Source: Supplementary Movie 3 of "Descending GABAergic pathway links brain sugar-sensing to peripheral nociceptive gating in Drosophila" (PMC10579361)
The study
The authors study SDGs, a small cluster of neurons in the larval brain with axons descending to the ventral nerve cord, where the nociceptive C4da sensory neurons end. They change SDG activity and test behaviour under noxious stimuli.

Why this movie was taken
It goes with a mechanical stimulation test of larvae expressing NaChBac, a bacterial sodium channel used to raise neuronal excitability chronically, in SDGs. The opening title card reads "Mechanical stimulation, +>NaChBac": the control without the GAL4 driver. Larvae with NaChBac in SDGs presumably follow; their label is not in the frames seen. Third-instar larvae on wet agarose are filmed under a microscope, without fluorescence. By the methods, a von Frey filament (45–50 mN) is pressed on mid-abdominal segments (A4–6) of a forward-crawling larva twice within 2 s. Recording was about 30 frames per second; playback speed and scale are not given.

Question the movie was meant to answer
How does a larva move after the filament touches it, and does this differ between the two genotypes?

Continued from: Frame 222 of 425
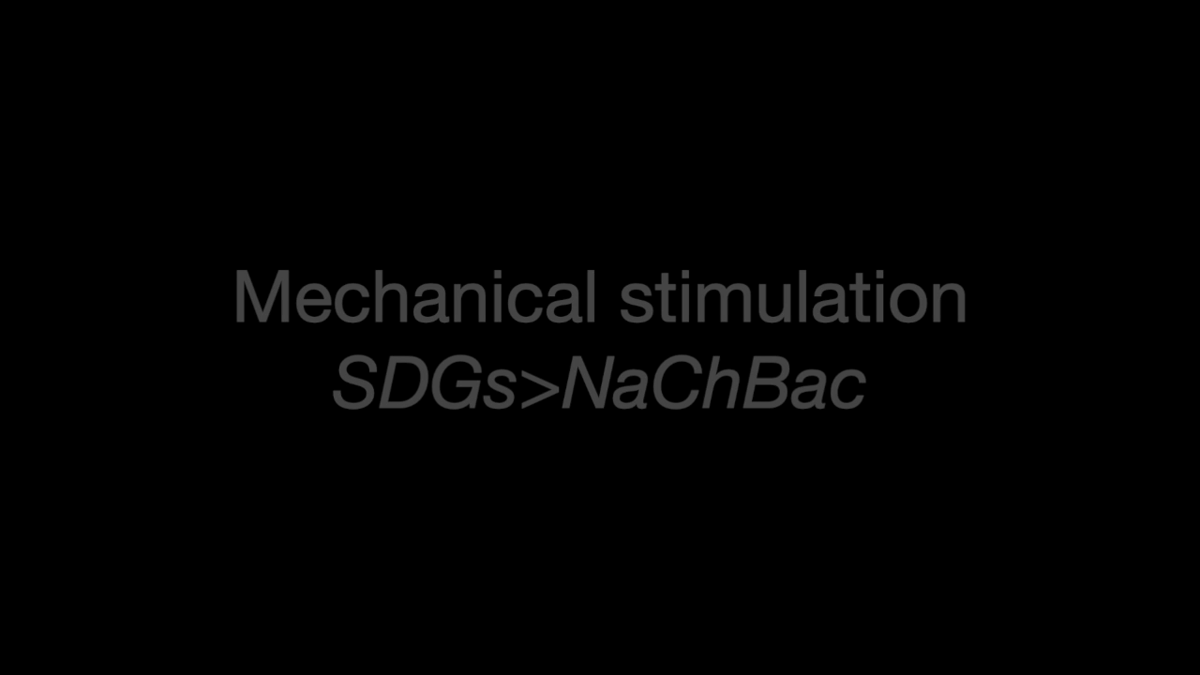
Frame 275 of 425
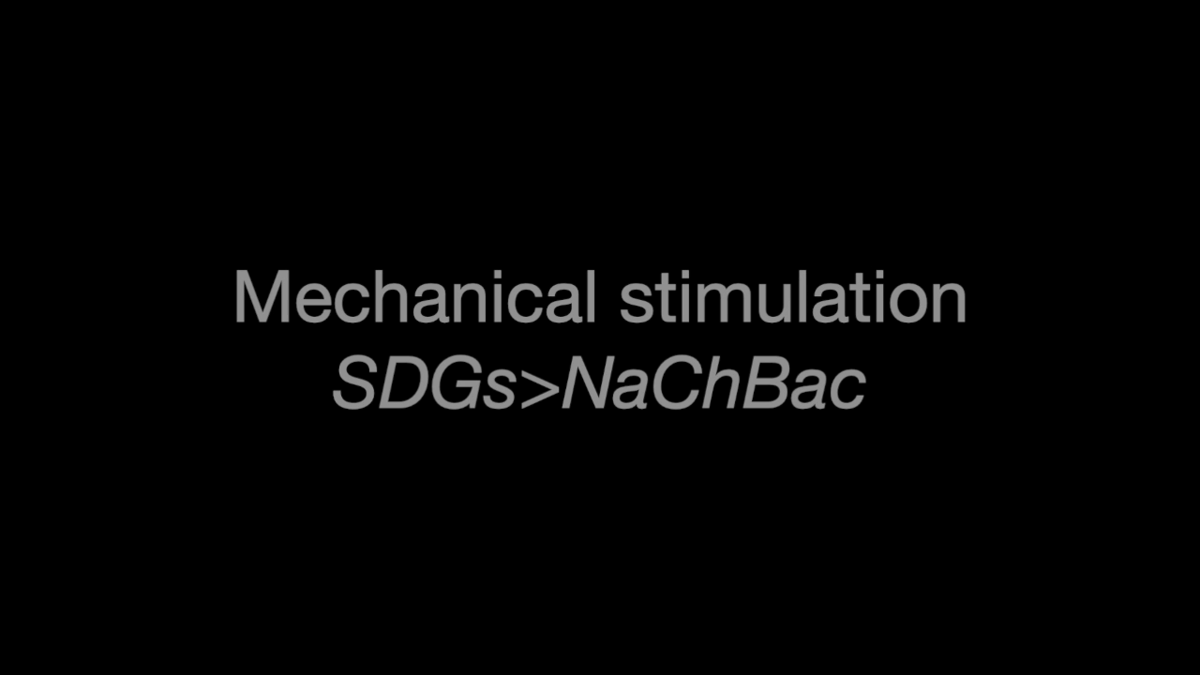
No SDGs>NaChBac larva has appeared yet: the title card only brightens and begins to fade, so this interval says nothing about how more excitable SDGs change escape.

When the larva does appear, the stage at which its response differs from the control's will be informative. If SDG output acts early, at C4da terminals or the interneurons they contact, the whole sequence of C-bend, rotation and lingering bend should shrink together, perhaps leaving only touch-like pausing or turning. If it acts later, on the command for rolling, the larva might still bend but not rotate; in other work, silencing Goro neurons removed rolling and spared bending [PMC5869015]. Because NaChBac is expressed chronically, the circuit may also have compensated during development. In Kenyon cells the channel even lowered excitability [PMC12487611], so raised SDG firing is an expectation that the movie cannot confirm. The driver could also label cells outside the SDGs, and the card names no GAL4-only control.

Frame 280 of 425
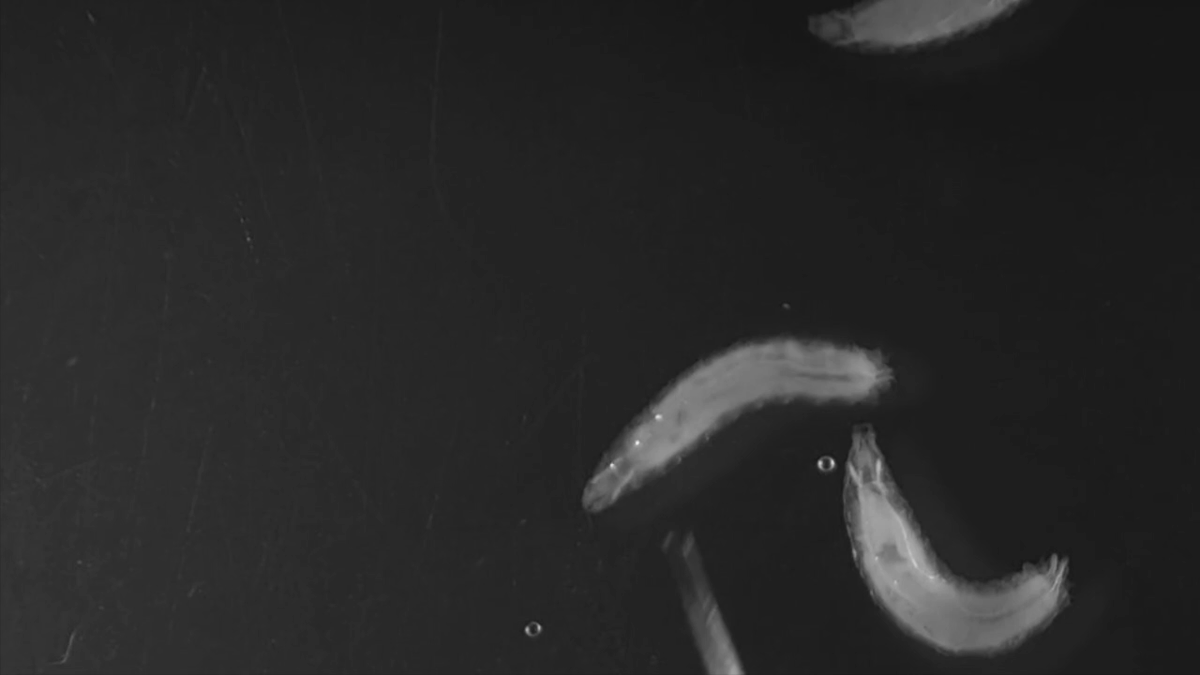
The SDGs>NaChBac larvae are now in view, and the probable test animal is still unpoked. Its body is extended and gently arched, with the narrow head opposite the posterior spiracles, and the filament tip stands clear of the concave flank of its front half. That shallow arch fits steering, so C4da neurons have probably not yet been strongly driven. One frame cannot show whether more excitable SDGs leave forward peristalsis intact. The paired tracheal trunks are less distinct than in the control larva, but a dark stripe runs along the middle of the rear beside a pale line, like the stripe between the control's trunks. The dorsal side is therefore probably up, and the stripe can serve as the marker for rotation.

A neighbour, presumably of the same genotype, is curved almost into a C with no filament touching it. Its body-wall muscles can therefore produce a deep bend, although whether this is spontaneous steering or follows an earlier, unseen poke is unknown. Bend depth alone will not identify escape here; its timing after contact, and any rotation, will matter more.

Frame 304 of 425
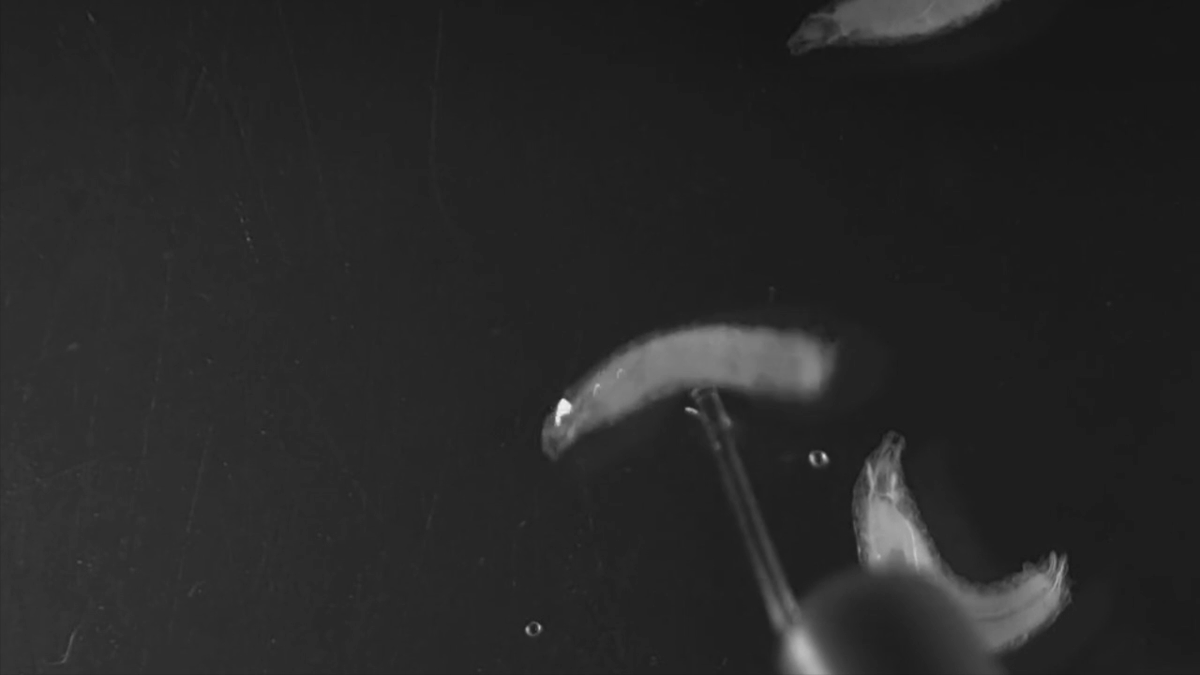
The SDGs>NaChBac larva is crawling when it is touched, and so far it shows no active escape. Before and during the first light contact its tail draws forward by about a fifth of a body length while the head barely advances, as at the start of a forward peristaltic wave. The rear motor circuits therefore probably still work despite the more excitable SDGs, though no full stride is seen.

The filament then pushes the midbody sideways, probably exciting touch neurons and perhaps C4da neurons. The whole body pivots by about 20°: the head end moves away from the filament while the tail swings back toward the filament side. A body pushed ahead of its centre would pivot this way, so the swing need not reflect one-sided muscle drive, although an active tail movement could add to it. The rear also blurs, which could mean a tail lift. The dark dorsal stripe sits nearer the far flank, a slight tilt that the push alone could cause.

The body wall folds much less than in the control, so this may be a weaker contact than a full press. The unpoked neighbour stays curved, so a held bend is not specific to poking.

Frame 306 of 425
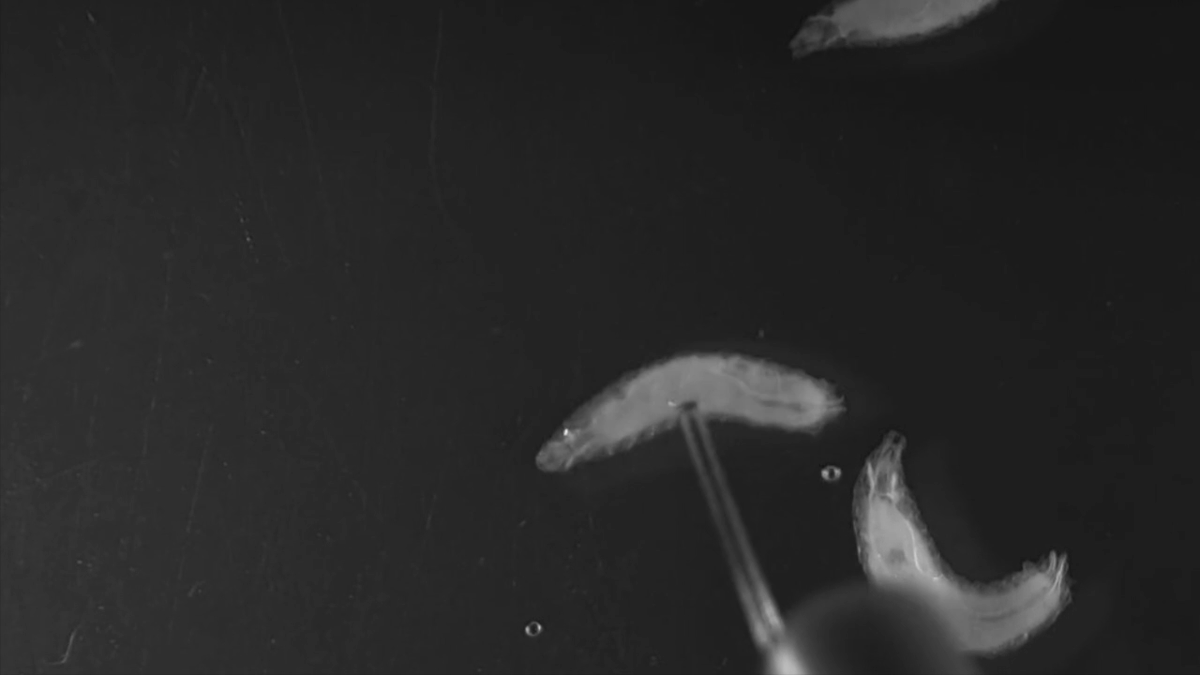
The SDGs>NaChBac larva still shows no clear C-bend or roll while the filament tip lies against and partly over its midbody. The flank closer to the filament remains concave, and the whole body settles back toward the filament side, the tail a little more than the head, so the arch deepens only slightly. Because the midbody shifts the same way, the larva may simply be moving back with the tip, though weak one-sided muscle contraction is possible. C4da and touch neurons are probably still being driven, but so far there is no sign of their input recruiting the full escape program. Two frames are too short to rule out a delayed response.

The body comes back into focus, so the earlier blur fits a brief lift off the agarose as well as a quick tail swing. The paired spiracles are visible, and the dark dorsal stripe again lies along the middle of the rear with a pale tracheal line beside it, so the slight tilt has gone and no net rotation has occurred. The curved neighbour barely moves.

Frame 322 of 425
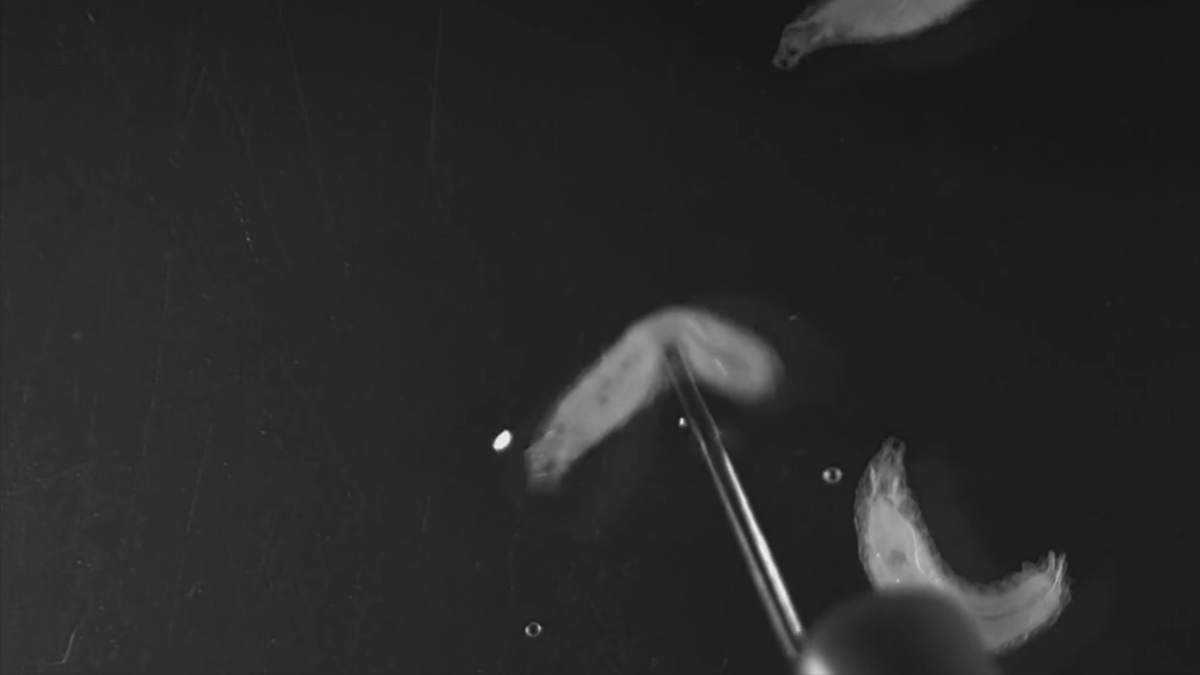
The SDGs>NaChBac larva passes through the gap between presses without starting escape. It first barely changes under the resting tip. When the filament backs off to the flank, its arch does not tighten. Instead the head reaches out, narrow and pointed, and the tail edges forward slightly, fitting resumed head extension or crawling, though no full peristaltic wave is visible. The tracheal line in the rear holds its place, arguing against rolling. The control's bend tightened after release, so here C4da input is probably not recruiting the bend-and-roll circuit, as expected if excitable SDGs restrain it. However, the gap is only a few frames, so a delayed response remains possible.

The filament then moves back over the midbody and presses hard, folding the larva sharply around its tip. That V is probably passive, with both ends lagging and the body blurred as it is displaced. This deep fold makes a weak press a poorer explanation from here on; the test is what follows release.

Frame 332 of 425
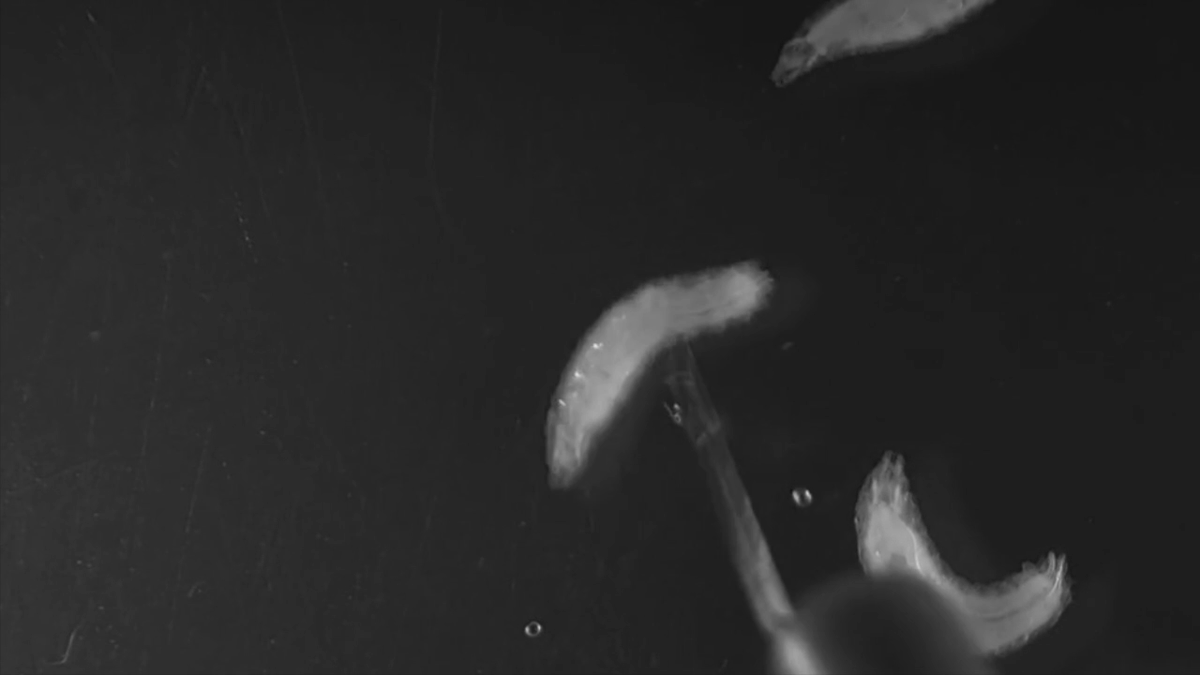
The SDGs>NaChBac larva takes a firm press, and its body springs open on release instead of curling further. The filament holds the midbody for about ten frames and carries the animal about a fifth of a body length across the agarose; the V narrows a little early on and then stays almost fixed, as expected of passive folding. Only the presumed head end keeps changing, from blunt to pronged and back, so its muscles are probably still moving the mouthparts. C4da neurons under the fold are probably strongly driven.

As the filament pulls away, the rear swings outward within two frames, leaving a shallow arch. Elastic recoil could explain that speed, though muscles may help. The control's bend tightened after release, so this opening fits SDG activity restraining nociceptive input before it recruits the bend-and-roll circuit.

The dark dorsal stripe stays visible along the rear during the press and after release, so the larva does not roll over. The stripe shifts slightly toward the concave flank and a dark internal spot in the front half is lost from view, which fits a small tilt as the filament lets go. A delayed response remains possible.

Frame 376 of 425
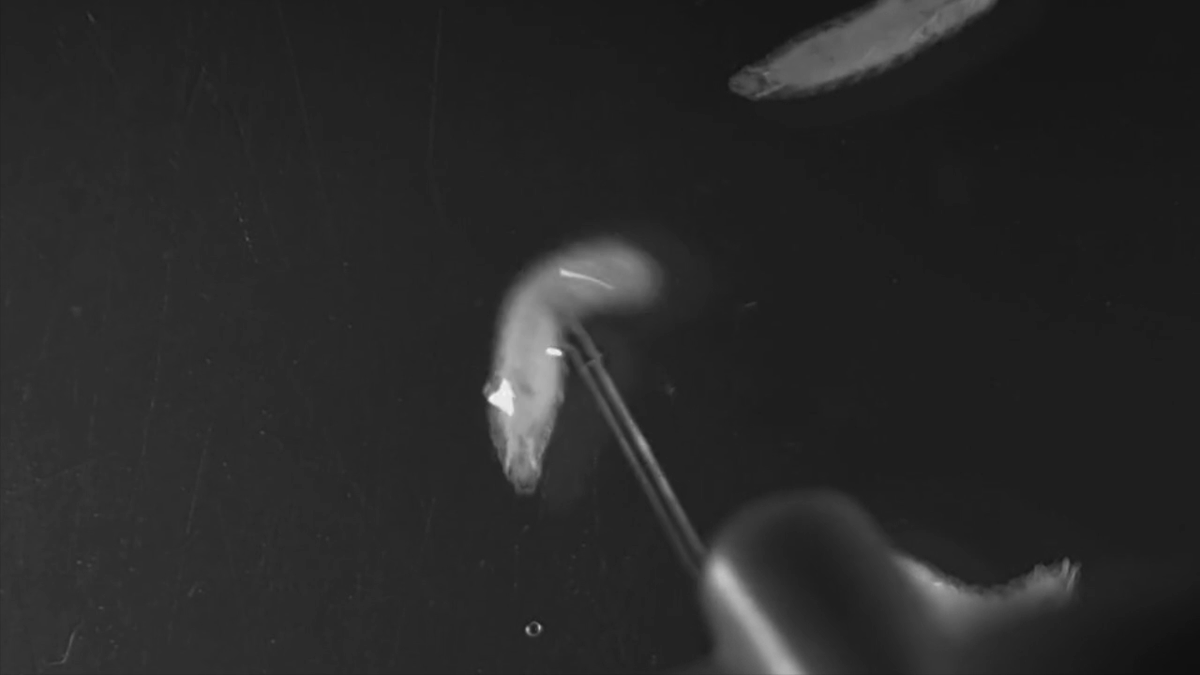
The SDGs>NaChBac larva's motor system returns to crawling-like movement after the press, not escape. Its arch opens further while head and tail both move headward, the tail by roughly a fifth of a body length, before progress slows. Recoil could straighten it, but advance at both ends fits a forward stride, though no complete peristaltic wave is resolved. The dark internal spot reappears in the front half and the dorsal stripe returns to the middle of the rear, so the slight tilt is undone without a roll. No delayed C-bend or roll follows in the interval of some twenty-five frames before the next contact, unlike in the control, consistent with excitable SDGs limiting recruitment of the escape circuit by C4da input.

The filament then returns, and the midbody folds almost to a right angle around it, probably a passive bend that again excites C4da and touch neurons. The rear becomes foreshortened and blurred while the head stays sharp, so it has probably lifted off the agarose; leverage or muscle contraction could do this, and a new escape attempt cannot be excluded. An untouched neighbour advances its head, arguing against general paralysis in this genotype.

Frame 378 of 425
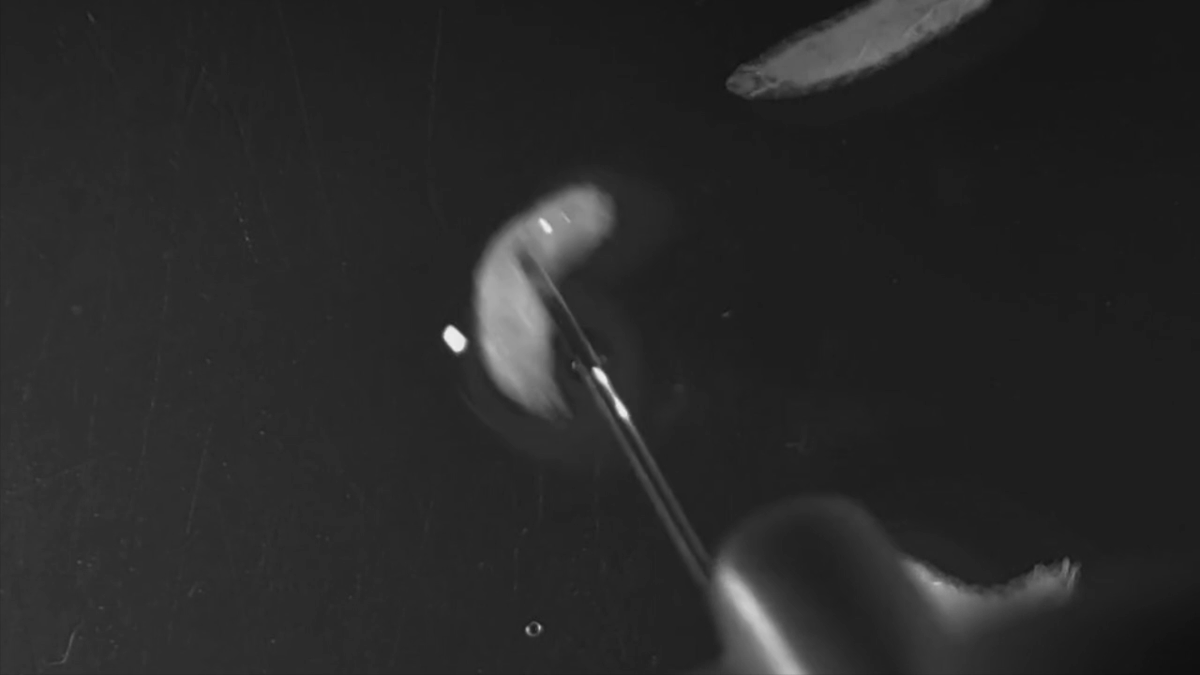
The SDGs>NaChBac larva is carried along by the renewed press, and its front half now joins the bend, so for the first time an active curl is a real possibility. As the filament advances over the midbody, the sharp right-angle fold becomes a rounder C around the tip, while head and tail both shift in the direction of the push. Earlier presses left the ends lagging; movement of the whole animal suggests that it has lost grip on the agarose, and the newly blurred head fits the front lifting or moving fast.

The head also swings inward toward the filament. One-sided contraction of anterior muscles could do this, perhaps as C4da drive begins to recruit bending despite the excitable SDGs, but leverage by the filament could too. The dark internal spot is no longer distinct; rotation or blur could explain that, so rolling is not shown. Whether the C persists or opens after release will help separate muscle drive from passive folding.

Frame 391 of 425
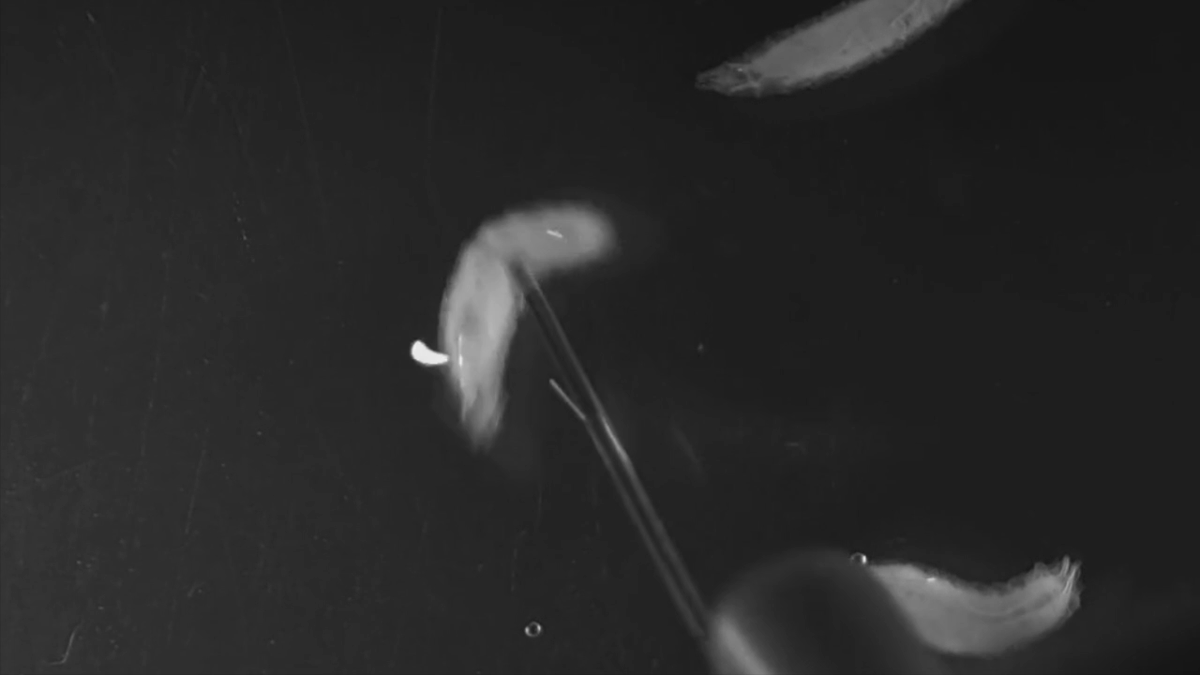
The SDGs>NaChBac larva's curl now looks mostly passive: it stays nearly fixed while the midbody is pinned, then opens as the load seems to ease. The filament appears bowed during the hold, so it is probably delivering substantial force and exciting C4da neurons strongly. Even so, no deepening C-bend or progressive rotation follows, consistent with excitable SDGs limiting recruitment of the escape circuit.

The presumed head end shortens to a blunt tip and then extends again with its pronged mouthparts exposed, so anterior muscles remain active without driving a whole-body escape.

Finally the front half swings outward and lengthens, leaving a wider bend. Recoil or active head extension could do this; renewed blur suggests the body is lifting with the filament. The dark internal spot is visible again, weakening my earlier hint of rotation. The tip has not clearly left the body, so a response after release remains untested. An untouched neighbour advances headfirst, fitting preserved locomotion.

